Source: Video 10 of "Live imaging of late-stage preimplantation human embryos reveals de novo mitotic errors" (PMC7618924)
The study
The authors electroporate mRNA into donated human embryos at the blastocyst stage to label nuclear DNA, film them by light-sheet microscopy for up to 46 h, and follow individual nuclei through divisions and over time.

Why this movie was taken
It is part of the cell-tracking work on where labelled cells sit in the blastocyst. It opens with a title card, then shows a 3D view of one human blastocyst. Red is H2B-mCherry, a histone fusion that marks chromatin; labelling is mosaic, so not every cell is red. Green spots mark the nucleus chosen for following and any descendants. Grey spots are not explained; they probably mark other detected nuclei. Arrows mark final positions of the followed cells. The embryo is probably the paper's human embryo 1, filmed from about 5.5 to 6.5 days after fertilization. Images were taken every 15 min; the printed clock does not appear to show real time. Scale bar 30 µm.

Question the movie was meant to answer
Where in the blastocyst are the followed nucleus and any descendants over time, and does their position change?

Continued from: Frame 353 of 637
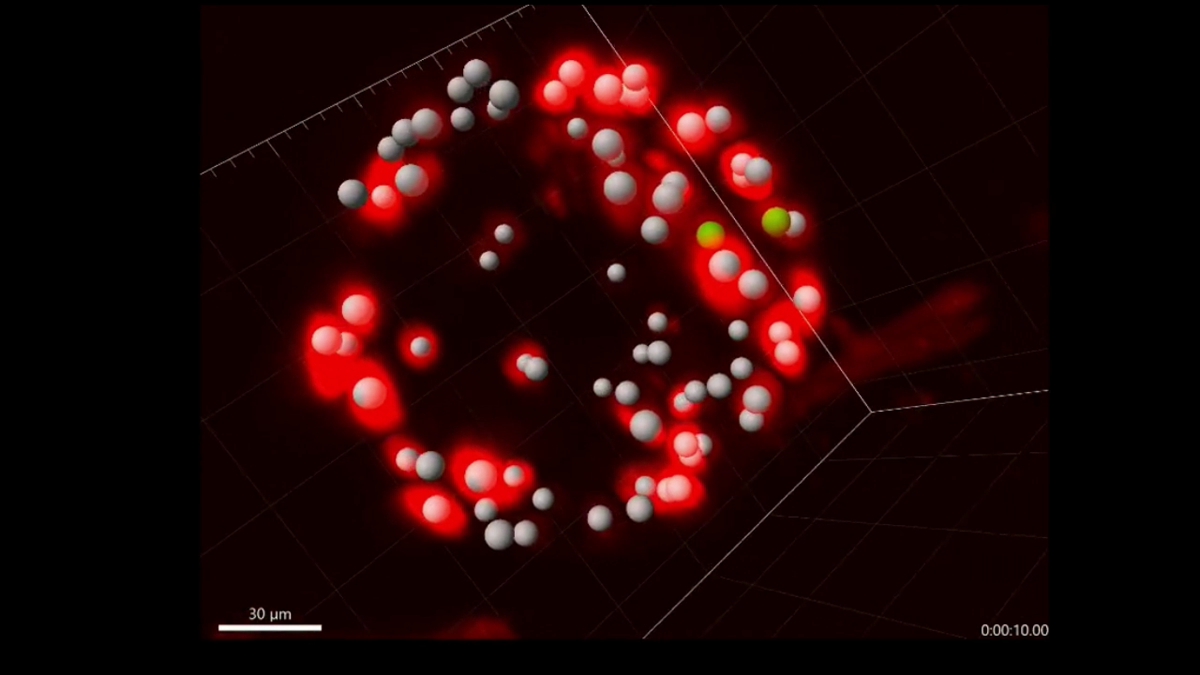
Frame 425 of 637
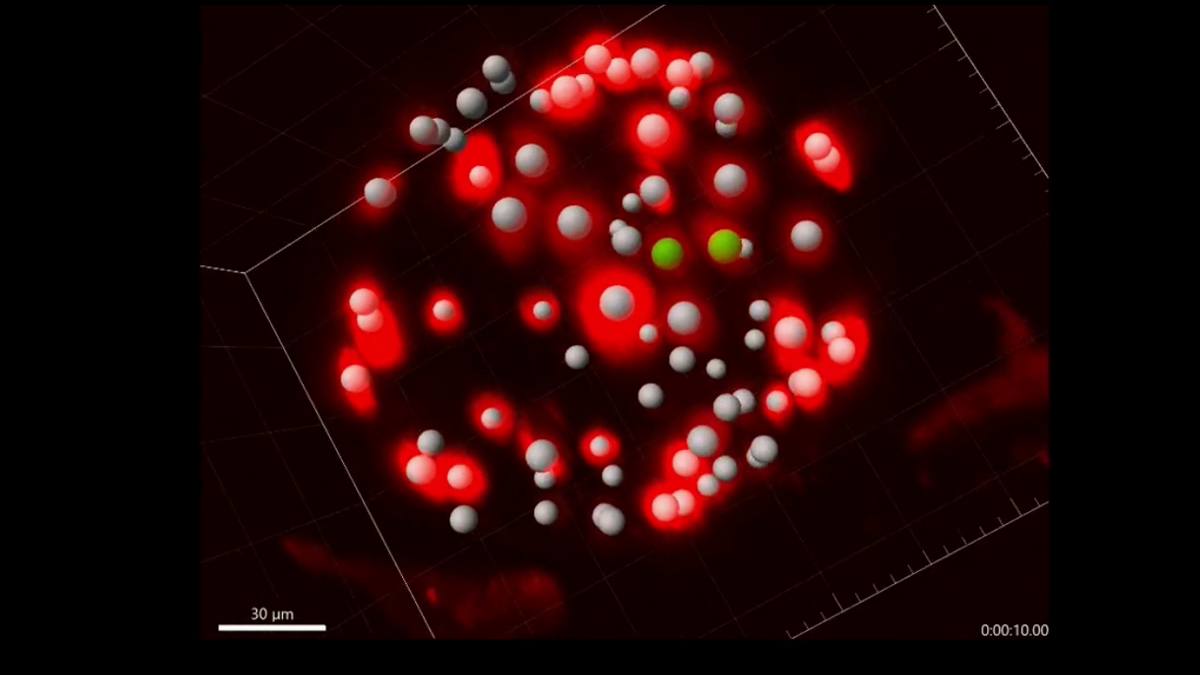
The embryo is still held at its last time point, and the view turns a little further before swinging back. The sisters' gap stays near 18-20 µm while the region is edge-on, then falls to about 16 µm. Allowing for the slight enlargement of the near side, their true separation is about 18 µm, roughly one to two cell diameters, as expected after a local step inward.

The strongly H2B-mCherry-labelled nucleus that seemed to touch the inner daughter now sweeps away to about 20 µm, more than twice as far as either sister moves. This supports its place in the near wall and means the two were superimposed, not in contact. The third nucleus moves least of the row and still lies on the inner daughter's far side from its sister, so the outer-to-deep order holds.

The wall nucleus that appeared about 5 µm beyond the outer daughter is now about 23 µm away, so that closeness was projection. The outer daughter's shift inside the outline fits a wall cell turning toward us. Lineage and outer contact remain untested.

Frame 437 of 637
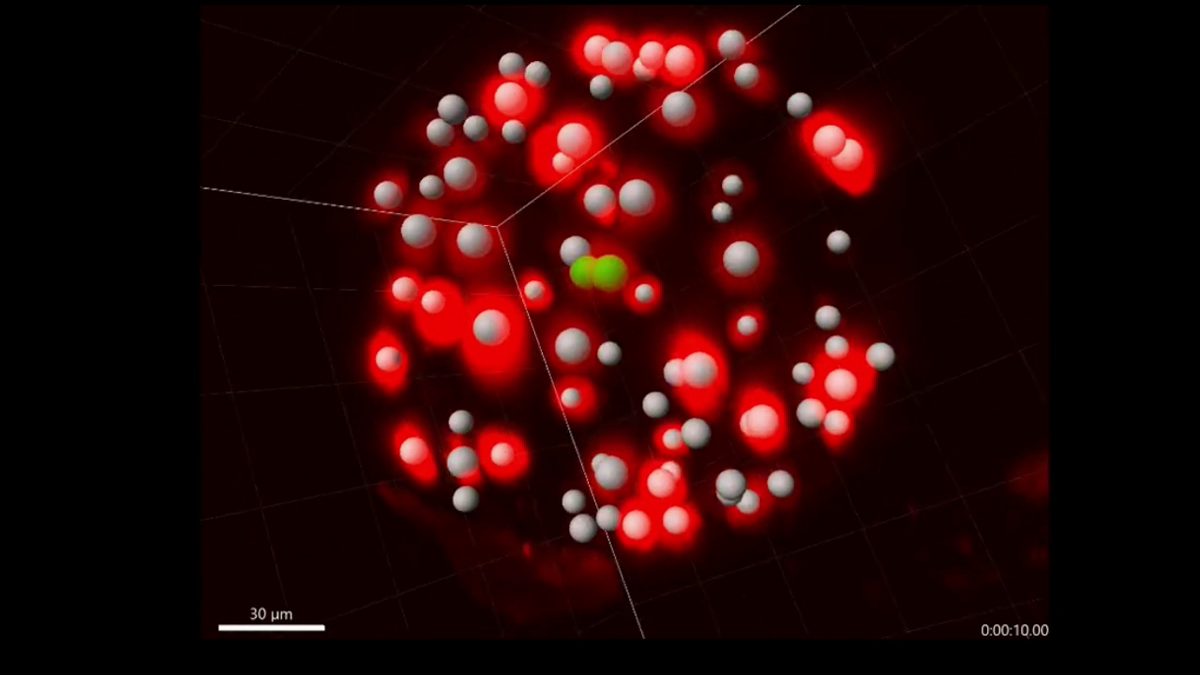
The embryo is still held at its last time point, so the sisters' approach from about 16 to 7 µm in projection, ending in overlap, is the returning view closing on their axis. The useful result is direction: as the outer daughter comes round toward the middle of the near face, its sister falls almost directly behind it. The line joining them therefore runs nearly perpendicular to the wall, as expected if one sister left the surface layer, not if both spread along the epithelium.

The depth order repeats on this return swing. The outer daughter travels about as far as nearby wall nuclei, its sister about 70% as far and the third nucleus about 45%, while far-wall nuclei cross the other way. For a blastocyst about 70 µm in radius, the turning views place the inner daughter about 14 µm beneath the layer of surface nuclei and the third about 24 µm beneath it, deep enough for a second and third tier of cells. A tethered outer contact would still be invisible with only chromatin labelled.

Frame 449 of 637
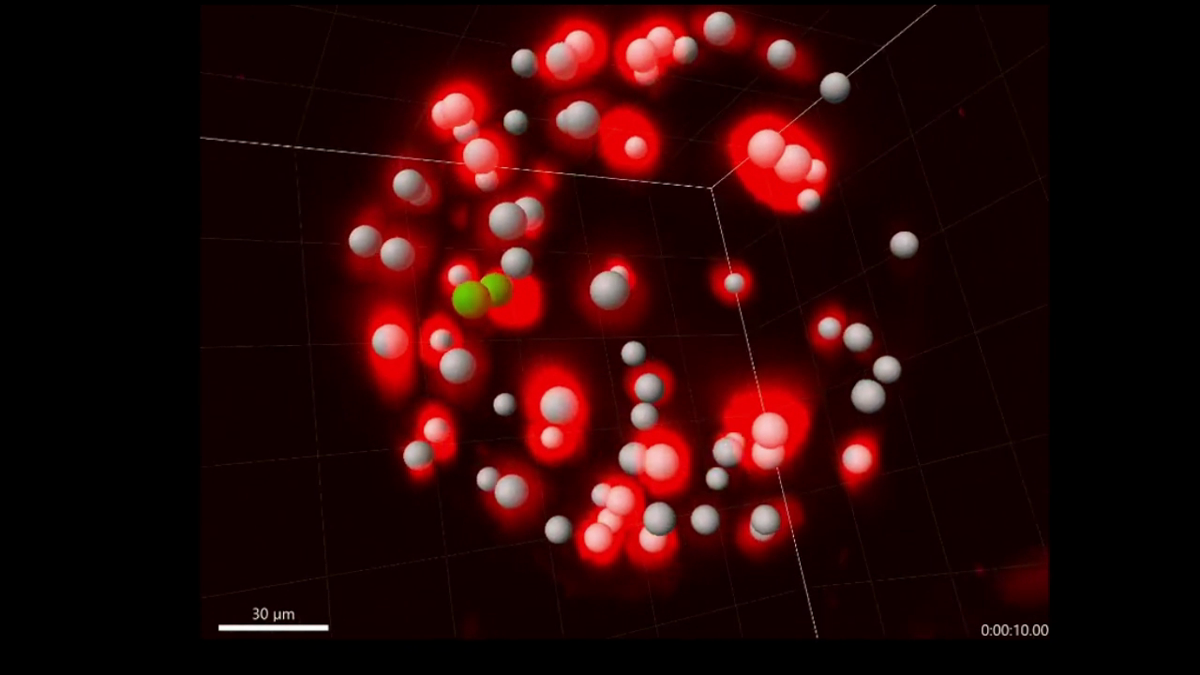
The embryo is still held at its last time point, so the sisters are not trading places. The view passes through the line joining them: the outer daughter fully eclipses its sister and then emerges on the rimward side, about 7 µm away in projection. The order expected of a surface cell with an inner cell beneath it holds again. The outer daughter travels as far as the near-wall nuclei, its sister about two-thirds as far and the third nucleus about 40%.

The eclipse happens well off the embryo's centre, so I should soften "nearly perpendicular": the sisters' axis tilts by about 20° from the inward direction. That still favours displacement below the wall over spreading within it, but allows some sideways movement too.

The strong H2B-mCherry signal now beside the inner daughter is not its chromatin condensing. It came from the other side of the pair, moving with the far-wall nuclei, so it probably belongs to a far trophectoderm cell.

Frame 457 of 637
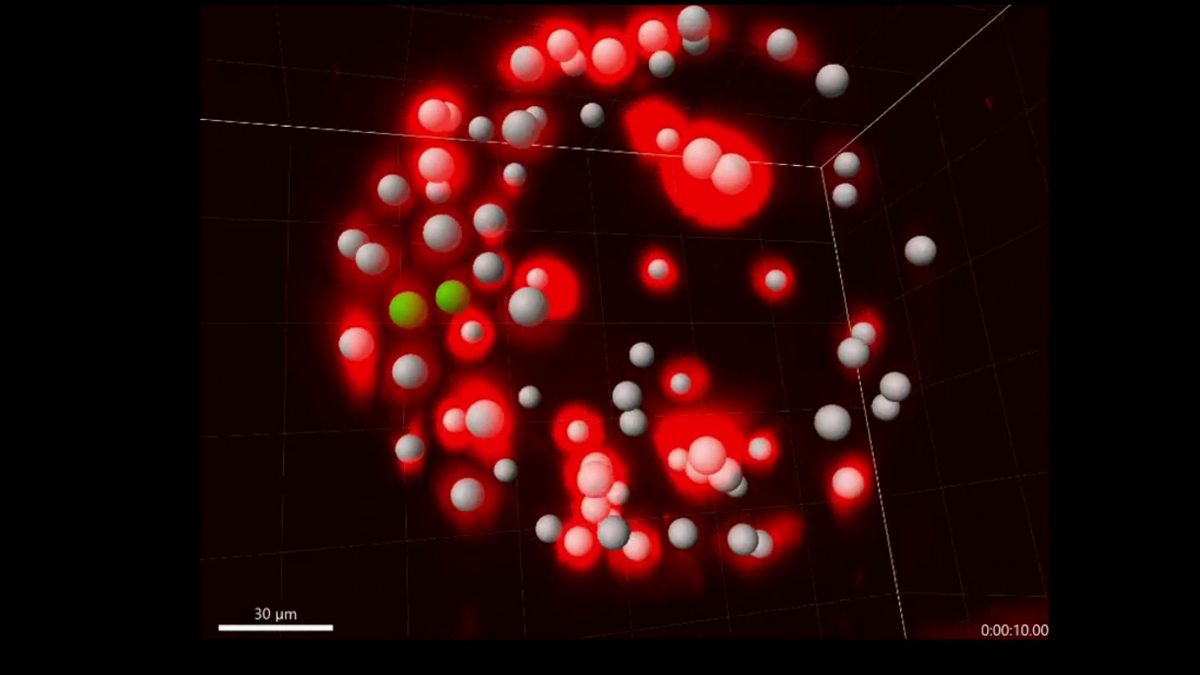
The embryo is still held at its last time point, so the sisters' separation from about 7 to 12 µm in projection is the view turning, not cells moving apart. The outer daughter sweeps like other near-wall nuclei, its sister about 65% as far, and the third nucleus about 43%.

Sweep alone does not show that a cell is internal, because trophectoderm nuclei near the rim also sweep slowly. The better test is to compare nuclei at matching depth. Rim nuclei moving about as much as the third nucleus lie well outside it, and wall nuclei at the inner daughter's depth lie well outside her. Combining the viewing angles puts her about 14 µm and the third about 24 µm beneath the surface layer, so both are internal.

The strong H2B-mCherry signal beside the inner daughter has moved away with the far-wall nuclei, confirming overlap rather than contact. Lineage and any narrow outer contact remain untested.

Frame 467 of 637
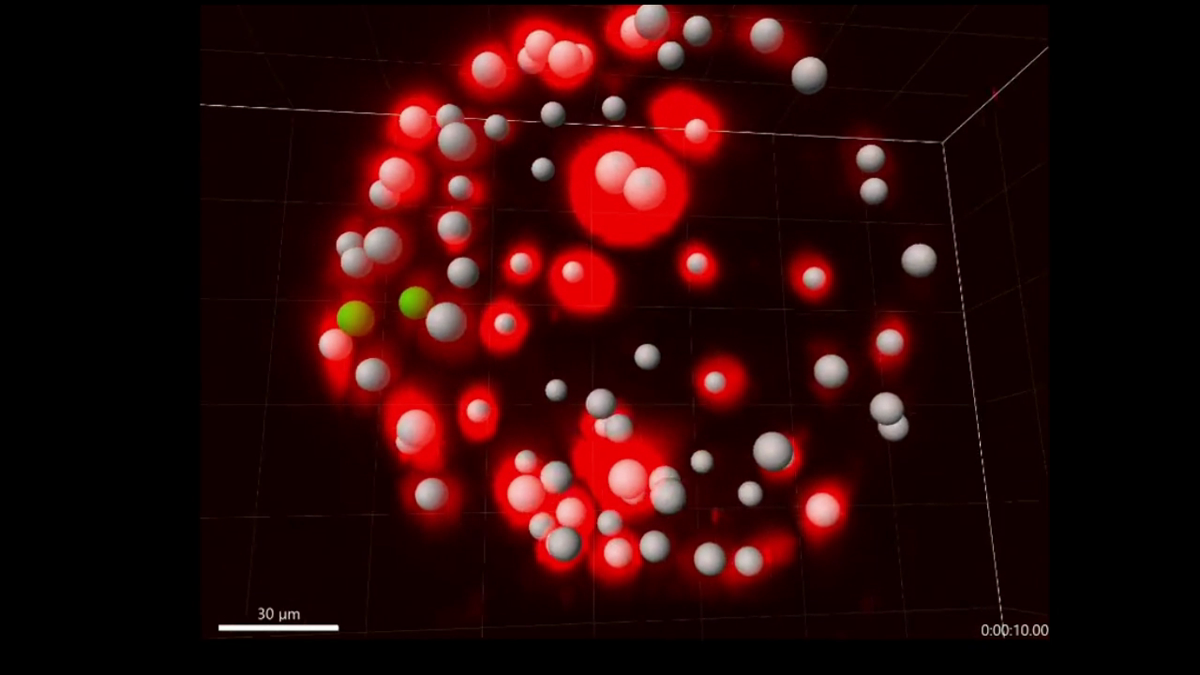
The embryo is still held at its last time point, so the sisters' apparent separation grows from about 12 to 16 µm because their region is turning toward profile, not because they migrate. The outer daughter approaches the rim, beside a wall nucleus that shifts much less, while its sister sweeps about 70% as far and stays inside. The third nucleus sweeps about half as far and lies roughly 14 µm beyond the inner daughter.

That repeats the surface-to-deep order seen in the earlier side view and fits local displacement from the epithelium after division. A second inner nucleus, next to the third, also moves in the near-wall direction but more slowly than the nearby surface nuclei, as expected for a small internal group such as the inner cell mass.

The large nucleus now apparently beside the inner daughter sweeps more than twice as far, so it probably lies in the near wall rather than within that group. An infolded wall or narrow outer contact remains possible.

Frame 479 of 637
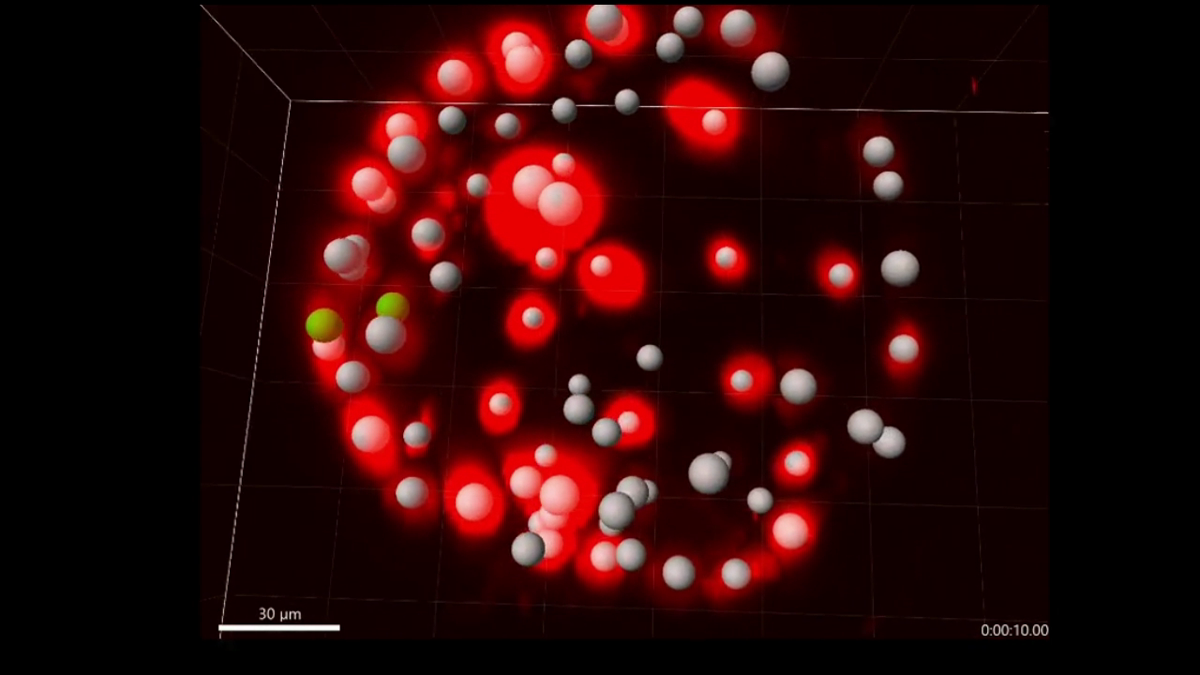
The embryo is still held at its last time point, so the sisters' widening from about 16 to 18 µm in projection is their region coming into profile, not migration. The outer daughter reaches the rim, where she is now about as peripheral as the H2B-mCherry-labelled wall nucleus beside her, supporting her place in the surface layer. Her sister sweeps about three-quarters as far and stays inside, with the third nucleus roughly 15 µm further in.

The large unfollowed nucleus crosses in front of the inner daughter, partly covering her, and moves over twice as far. This confirms that it lies nearer the viewer, probably in the near wall and tens of micrometres from her rather than in contact. The second inner nucleus moves about as far as the inner daughter, suggesting a similar depth. A small internal group therefore remains the likeliest reading, consistent with inner cell mass, but joining that group in space does not show that she adopted its fate.

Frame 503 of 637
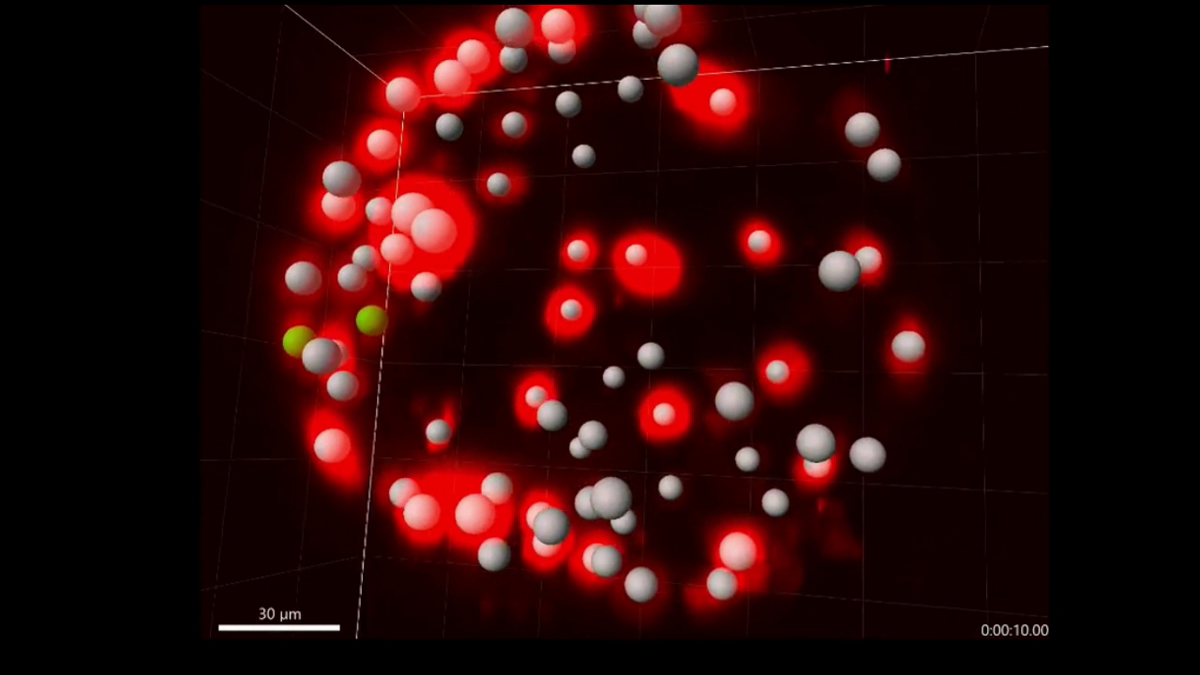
The embryo is still held at its last time point, so the sisters' widening from about 18 to 19 µm in projection is the view reaching profile, not migration. The outer daughter is now the outermost marked nucleus on her stretch of the rim, because the wall nucleus that shared the edge has begun to turn behind it. That gives the best support yet for a place in the trophectoderm. Her sister lies well inside, and the third nucleus, about 16 µm further in, moves as far as she does. The two therefore sit at similar depth, and this spacing is close to real.

The second inner nucleus moves about one and a half times as far as the inner daughter, but this does not return it to the near wall: across all the viewing angles it stays about 17 µm beneath the surface layer, at nearly the same distance from the viewer as she is now. The inner daughter, the third and the second inner nucleus thus lie within 15-19 µm of one another, which fits a small internal group. The large unfollowed nucleus has swept off the inner daughter, confirming overlap.

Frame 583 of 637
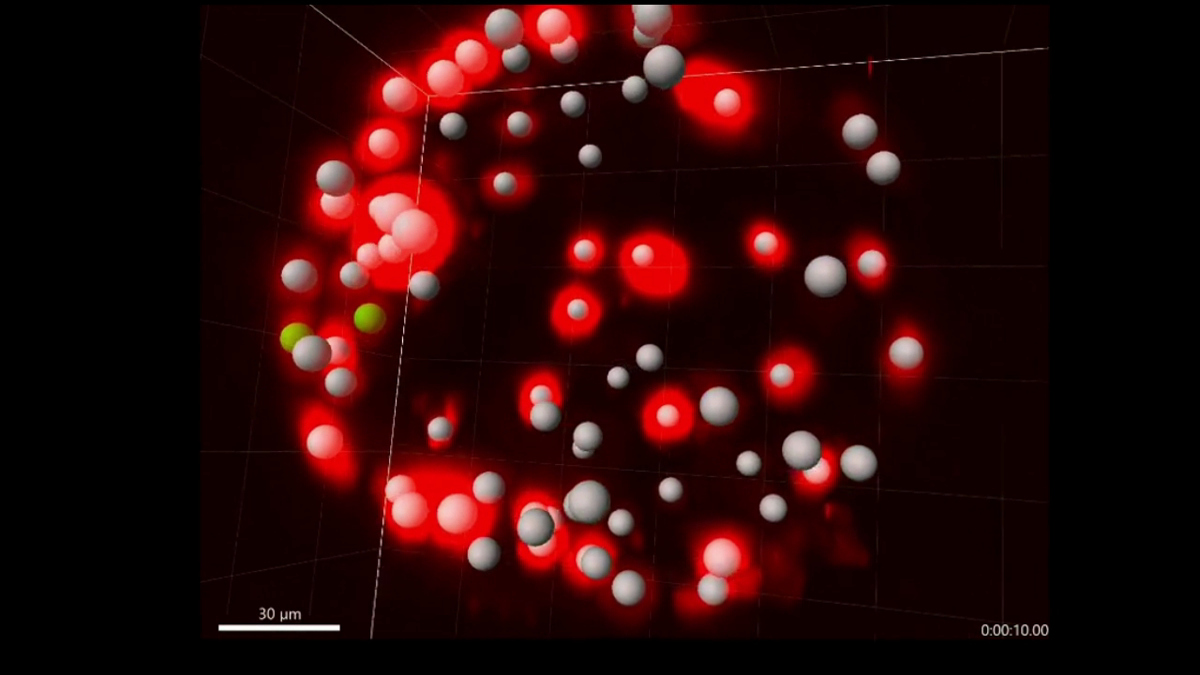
The embryo is still held at its last time point, and the view swings further round and then comes back almost to where it started. The sisters stay 18-19 µm apart throughout and hardly shift themselves, while near-wall nuclei sweep up to about 25 µm. Both daughters must therefore lie near the same depth, so this gap is close to their true separation. With the outer one at the limb of the wall and their axis tilted by about 20°, her sister sits roughly 14 µm beneath the layer of surface nuclei, the firmest measure so far of the internal position. The third nucleus also barely moves and stays about 16 µm further in.

A near-wall nucleus swings across the outer daughter and becomes equally peripheral, so she is one of several surface nuclei rather than the single outermost. Some nuclei apparently level with the inner daughter drift the opposite way; they lie on the far side and may be curving wall, so that whole band should not be called inner cell mass. Retained outer contact and fate remain untested.

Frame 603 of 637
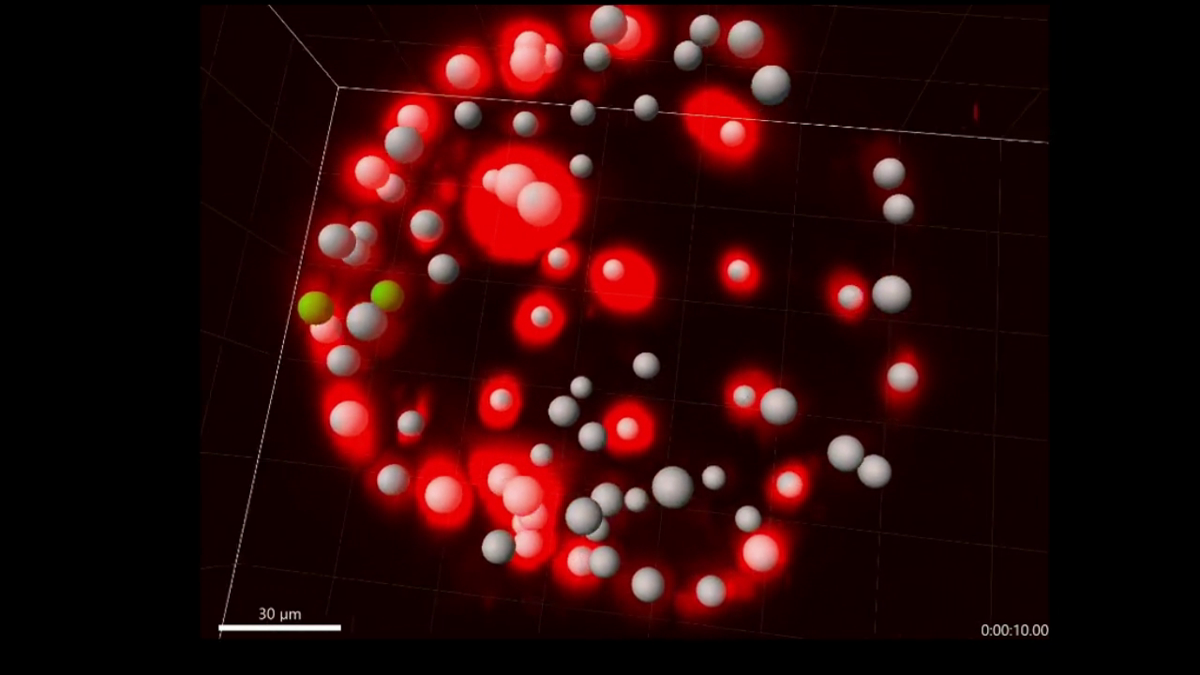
The embryo is still held at its last time point, and the turning view again leaves the sisters about 18 µm apart. The outer daughter, her sister and the third nucleus shift by the same amount along the sweep, while near-wall nuclei travel up to about 30 µm and far-wall nuclei go the other way. All three therefore lie near mid-depth, so the row running inward from the rim is real. The outer daughter is again the outermost nucleus on her stretch, as expected of a trophectoderm cell. The nucleus now apparently between the sisters is a near-wall cell passing in front, not one inserted between them.

The strongly labelled crowd beside this row breaks up: two nuclei sweep away together within the H2B-mCherry glow, others lag behind. It was thus cells at several depths superimposed, not a compact inner cell mass. The inner daughter's position is well supported, but the lineage she joined is not.

